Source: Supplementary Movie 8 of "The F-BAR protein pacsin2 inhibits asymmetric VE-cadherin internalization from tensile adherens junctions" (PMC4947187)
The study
The authors use live and fixed imaging of cultured human umbilical vein endothelial cells (HUVECs) to study pacsin2, a protein with a membrane-binding F-BAR domain, at cell-cell junctions. They focus on focal adherens junctions (FAJs), VE-cadherin-based junctions that are connected to pulling actin bundles and run perpendicular between cells.

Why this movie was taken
It tests the role of the F-BAR domain. The HUVECs express pacsin2[R50D]-GFP (green), carrying a point mutation that stops the protein recognising curved membranes, and α-catenin-mCherry (red), a marker of adherens junctions. Right: merged overview with two boxed regions, 1 and 2. Left: enlargements of region 1 (top row) and region 2 (bottom row), each as GFP in grey, mCherry in grey, and merge. Small handles on the box outlines are display artefacts. Widefield, 63x objective, one frame every 30 s; the printed clock runs from 00:00 to 34:30 (min:s). No scale bar is shown.

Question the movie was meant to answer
How do the junctions behave over time, and where is the mutant pacsin2 relative to them?

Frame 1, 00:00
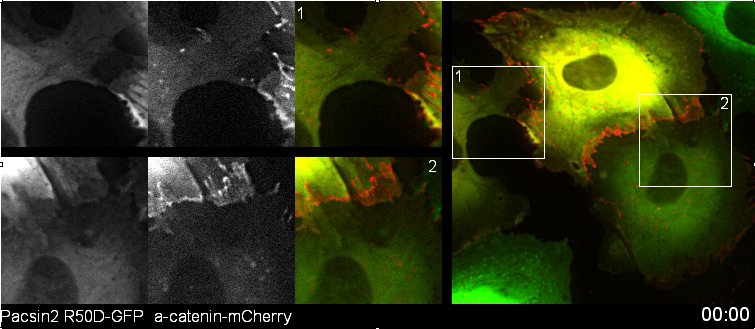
Endothelial cells hold together through VE-cadherin, which binds its counterpart on the neighbouring cell and links through β- and α-catenin to actin. Where contractile actin bundles pull end-on, contacts become focal adherens junctions (FAJs): short streaks along the line of pull, where tension probably bends the paired membranes into tubes or folds. Wild-type pacsin2 is known to gather at the trailing end of FAJs and to limit VE-cadherin internalization there. R50D disables curvature recognition by the F-BAR domain, so the test is whether the mutant still reaches FAJs and how these junctions then behave.

At the start these HUVECs form an incomplete sheet with open gaps. In region 1, α-catenin marks separate, finger-like streaks between the central cell and its left neighbour, as expected for FAJs under pull. In region 2 it forms a jagged line beside a net-like patch, probably where the two cells overlap. The mutant is mostly diffuse in the cytoplasm and weaker over nuclei, with no clear enrichment on the streaks. The exception is the cell margin beside the region 1 gap, where both proteins are bright; a thick or ruffled edge could raise both signals in widefield, so this alone does not show recruitment.

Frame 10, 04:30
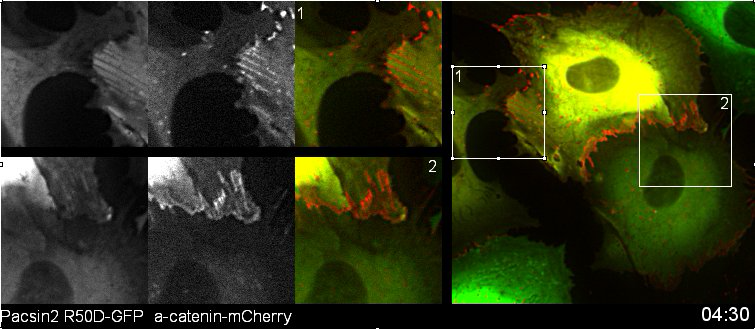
The central cell pushes out thin lamellae over its neighbours, and the contacts behind each advancing edge are drawn into FAJ-like streaks. In region 1 its margin spreads quickly toward the left cell and into the gap within the first minute or so. From about 02:00 the part facing the gap becomes notched and pulls back, while the part over the neighbour holds. There, the few α-catenin streaks become a comb of long, parallel lines running back from the edge, probably cadherin clusters aligned along actin bundles. In region 2 the net-like patch resolves into elongated streaks as its outer corner pushes over the lower cell.

The mutant is striped in the region 1 comb too, but out of register with the junctions: by 03:30 it is lowest where α-catenin peaks and highest in between. Probably the junctions and their actin bundles displace cytoplasm, which bulges between them, so these stripes report cell thickness rather than binding. The bright gap margin flattened and lost its intensity as it spread, and a spot at the region 2 corner brightened in both channels near 04:00, then dimmed; both suit transient ruffling better than junction recruitment.

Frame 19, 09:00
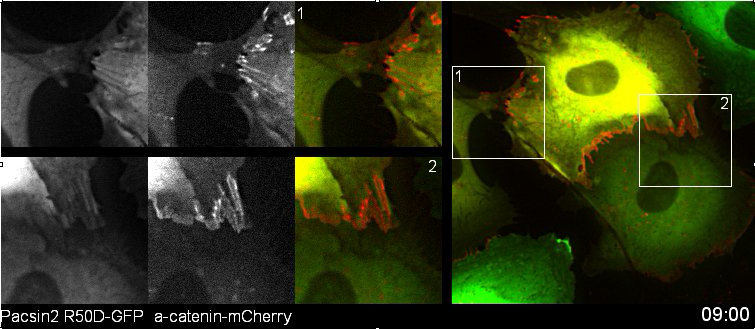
Contraction now dominates over spreading: both cells draw back, and the contacts that hold are pulled into fewer, straighter FAJs. In region 1 the left neighbour's thin sheet withdraws above the bridge, so the gap there nearly doubles. The central cell's α-catenin comb thins gradually from about 06:00; its remaining lines fan back from bright tips at the contact with the left neighbour, probably the anchored ends of actin bundles. From about 05:00 small openings dark in both channels appear between those tips, probably where tension parts the membranes between anchored clusters. The margin facing the gap hollows, and behind it a straight line dark in both channels, with a bright rim, becomes distinct, suggesting a taut actin bundle or a crease. In region 2 the outer corner retracts between its anchors, leaving a sawtooth edge and long parallel streaks.

The mutant's region 1 stripes still alternate with the α-catenin lines instead of lying on them, which argues against binding along the junctions and fits cytoplasm squeezed between bundles. The lower-left cell's free margin also brightens with mutant from about 06:00, probably a ruffle, showing that local brightness does not require a junction.

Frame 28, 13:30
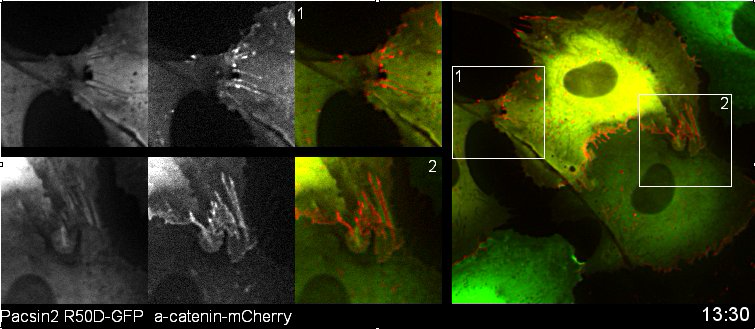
The central cell switches back to protrusion while its tensioned contacts hold. In region 1 a thin arm of the left neighbour meets it below the bridge around 10:00, enclosing a round opening that closes by about 11:30. New lamella fills the hollow above the bridge by about 11:00, then advances along the upper gap with a ruffled front. At the bridge, α-catenin condenses into a few bright, inward-running streaks, and a dark opening between their outer ends enlarges by 13:30, again suggesting that tension parts the membranes between anchors.

In region 2 the corner grows a rounded lobe past its streaks by 12:00, which flattens by 13:00; another lobe is prominent at 13:30. The long FAJ-like streaks persist throughout, so the edge can remodel within a minute or so without dismantling them.

The mutant's stripes in both regions lie between or beside the α-catenin streaks, with a dip on the streaks themselves. They are strongest near the outer ends, not at the inward, trailing ends where wild-type pacsin2 would be expected. The mutant's bright patch in the latest lobe overlaps raised α-catenin, so thick or overlapping membrane explains it better than curvature-dependent recruitment.

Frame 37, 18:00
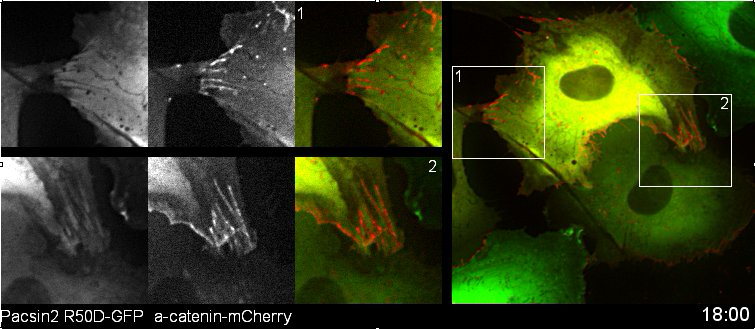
The central cell reseals the opening at its bridge to the left neighbour, then consolidates that contact under tension. In region 1 a thin lamella wraps around the opening from 14:00; the opening stays dark through 15:30, fills at 16:00 and is gone by 16:30, so closure itself is quick. The contact zone shifts toward the neighbour, and α-catenin's bright spots give way to longer streaks behind it. Probably protrusion restores membrane overlap, new cadherin bonds form, and actin draws them into lines.

In region 2 the lobe broadens around 15:00, then withdraws by 18:00, leaving the persistent FAJs converging near the corner. The adjoining margin smooths into shallow arcs, suggesting that tension is spread between fewer anchors.

The mutant's region 1 stripes still run between the α-catenin streaks, as cytoplasm displaced by junctions and their bundles would. The right-hand neighbour's edge, already in region 2 by 15:00, brightens with mutant from 16:30, probably by ruffling. It shows little α-catenin, but that whole cell carries only about a fifth of the lower cell's α-catenin-mCherry relative to mutant, so this says little about which proteins enter the ruffle.

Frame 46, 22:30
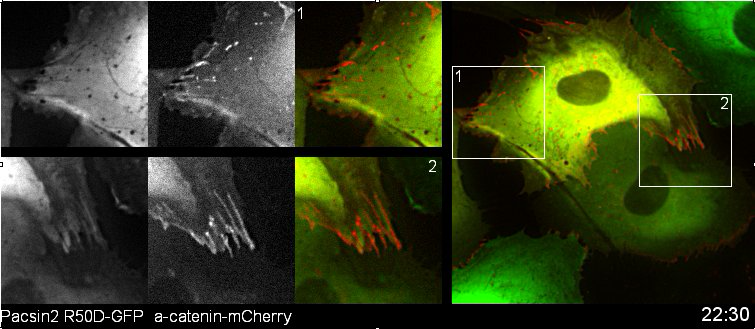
The central cell repeats its cycle of opening and resealing at the bridge, moving further over the left neighbour's side. In region 1, openings dark in both channels reappear between the streaks' outer ends by 19:00, are largest at 20:00 and have closed by 20:30 as lamella advances around them; new ones appear at 22:00–22:30. α-Catenin's long streaks become shorter pieces and spots, probably as cadherin clusters are rebuilt around the moving contact. Along the lower gap, the margin brightens in both channels at 21:00, flattens, then extends a ruffled lamella with a bright band behind it by 22:30, suggesting a membrane fold or thicker cytoplasm.

In region 2 the membrane draws back between anchors, leaving the FAJs as separate, finger-like points whose long streaks persist.

In region 1 several α-catenin streaks coincide with thin lines poor in mutant, and in region 2 the brightest mutant stripe lies beside the outermost streak, toward the cell's interior; neither pattern suggests junction binding. The right neighbour's mutant-rich edge dims by 19:00–20:00 and brightens again at 22:30, consistent with recurrent ruffling.

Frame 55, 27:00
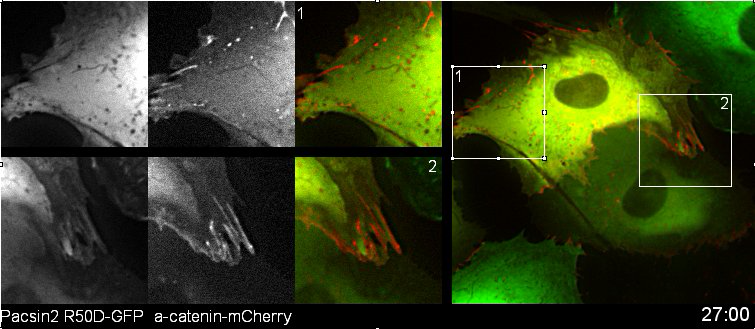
The central cell closes the openings at its bridge again, and this time it keeps advancing as the left neighbour's edge recedes; since 04:30 its tip has crossed about half the width of region 1. There the dark slits enlarge by 23:00–23:30, then fill by about 25:00 as a ruffled front spreads across them and broadens the bridge. The lamella entering the lower gap is meanwhile withdrawn, its bright band fades after 23:00, and the margin becomes a smooth concave arc by 25:00, probably held taut by actomyosin between its anchors. α-Catenin rearranges into longer streaks along the upper flank and spots at the advanced tip.

In region 2 the FAJs persist with a slot dark in both channels between two of them, while thin membrane fills in around some tips by 27:00, so protrusion resumes without dismantling them.

The mutant is not raised on the bright α-catenin streaks of the region 1 bridge, and along the upper flank it is slightly lower there. In region 2 a mutant-rich patch strengthens from about 25:00, but it lies largely between the streaks, better explained by local membrane thickness or folding than by junction binding. The right neighbour's edge dims, then shows bright ruffles again from 26:00.

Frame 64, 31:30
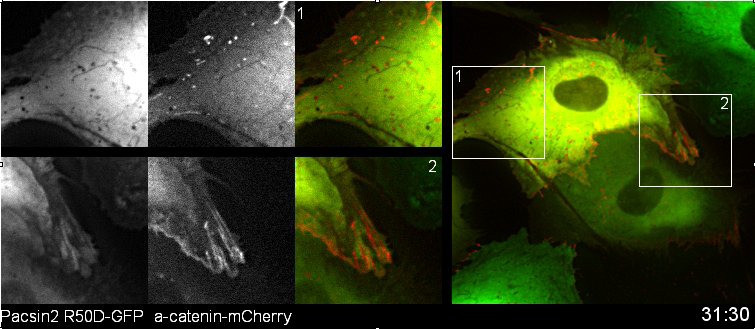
The central cell now sends thin lamella into the gap beside its bridge to the left neighbour, while the tensioned contacts there are rearranged. In region 1 a faint lamella spreads along the upper flank by 28:00 and carries small ruffles at 29:00. From about 28:30 it borders a dark slit above the bridge, which stays open through 31:30. α-Catenin's long flank streaks break into short pieces and spots, probably because the new overlap relieves the pull that aligned them.

In region 2 the FAJs persist but draw closer together, and rounded membrane lobes extend past their tips from 30:00; the dark slot between the FAJs, still open at 30:30, is nearly filled by 31:30. The cell's outer flank narrows, leaving thin spikes that are probably retraction fibres. The right neighbour ruffles brightly at 28:00, then flattens toward that flank.

The mutant fills the cytoplasm and is excluded from round and thread-like structures, probably vesicles and mitochondria. Its region 2 patch fades while the α-catenin streaks remain, and what stripes persist lie between the streaks, again arguing against stable junction binding.

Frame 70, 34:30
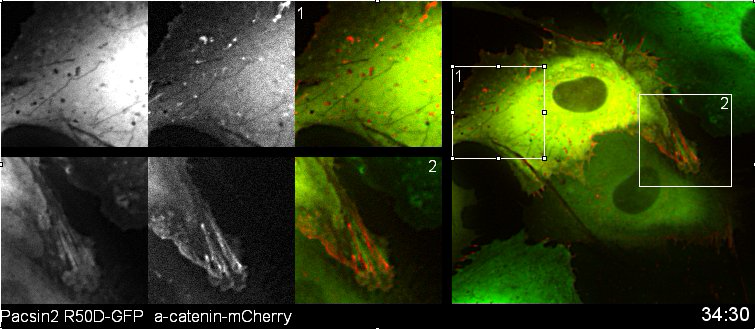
The central cell narrows its last opening at the bridge to the left neighbour but has not finished sealing it. In region 1 the dark slit, bordered by thin lamella, stays open through 34:00, and in the final frame it is dimmer-edged and about half as large. α-Catenin there is left as short pieces and spots. Long threads that exclude the mutant straighten toward the bridge, probably mitochondria or actin bundles aligned with the pull. Some round structures that exclude the mutant keep mCherry signal, so these may be lysosomes, where mCherry survives acid.

In region 2 the FAJs persist while their tips gain a ruffled fringe. The outer spikes disappear by about 33:00, and the right neighbour advances toward that flank, with a mutant-rich ruffle from 33:30; that cell has little α-catenin-mCherry throughout.

The mutant's stripes among the region 2 FAJs are clear, but they lie between the α-catenin streaks, probably as cytoplasm squeezed between junctions. Across the movie, junctions form, persist and remodel without mutant enrichment along them or at their trailing ends, consistent with recruitment needing curvature recognition; endogenous pacsin2 may still act there unseen.

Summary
Endothelial cells keep contact by balancing actin-driven protrusion against actomyosin pull on VE-cadherin clusters. Protrusion probably supplies membrane overlap for new bonds, and tension aligns them into FAJs. Here the central cell first spread over its neighbours (00:00–04:30), with α-catenin forming a comb of streaks in region 1 and replacing a net-like patch with elongated streaks in region 2. Both cells at the region 1 bridge then drew back, leaving fewer, straighter FAJs (09:00).

In region 1, small openings appeared between anchored streaks from about 05:00. They enlarged by 13:30, closed by 16:30, reopened at 19:00–20:00 and again from 22:00, and were filled by about 25:00. The central cell meanwhile advanced as its left neighbour's edge receded. A last slit, open from about 28:30, was only half closed at 34:30, with long streaks replaced by short pieces and spots. In region 2, long FAJs persisted and converged while membrane lobes came and went around them. Pacsin2[R50D] stayed largely cytoplasmic, with stripes between the streaks and brief ruffles.

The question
The junctions form, align, persist and remodel without accumulation of the mutant along them or at their trailing ends. In region 1 the mutant is lowest where α-catenin peaks, from 03:30 until at least 21:30, and its stripes are strongest near the outer ends. In region 2 its stripes lie mostly between or beside the streaks, through to 34:30. In the study's wild-type movie (Supplementary Movie 5), pacsin2 instead peaks on the streaks, toward their trailing ends, and also marks bright puncta that the mutant lacks here.

The movie therefore gives a fairly clear answer, fitting a need for the F-BAR domain. Limits remain: the wild-type comparison uses other cells, very weak binding could hide under the cytoplasmic signal, and endogenous pacsin2 may still support the junctions.

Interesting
First, the region 1 contact repeatedly opened and resealed under new lamella. This resembles junction-associated intermittent lamellipodia, which in HUVECs form where VE-cadherin is sparse, close small gaps, and need Rac and Arp2/3 (PMC5738342). The openings are clear, but the mechanism here is a guess, and membrane thinning could mimic a gap. A membrane dye and a Rac biosensor, with Arp2/3 inhibition, would test this.

Second, region 2 FAJs outlasted many edge changes, while region 1 streaks fragmented as overlap grew. Sustained pull may preserve FAJs. I am confident of the contrast, less of its cause. Laser-cutting the attached actin bundles or acutely inhibiting ROCK, with photobleaching of α-catenin, would show whether tension sets their lifetime.

Third, the mutant forms a negative image of the region 1 FAJs. Junctions and their actin bundles probably displace cytoplasm, leaving ridges between them. I am confident of the pattern, less of its cause. Imaging the mutant against a cytosolic marker and an actin probe would test this: if the marker shows the same stripes, they reflect cell thickness. The same ratio would show whether the right neighbour's mutant-rich ruffles are more than thick membrane; their lack of α-catenin is expected, because that cell expresses very little α-catenin-mCherry.

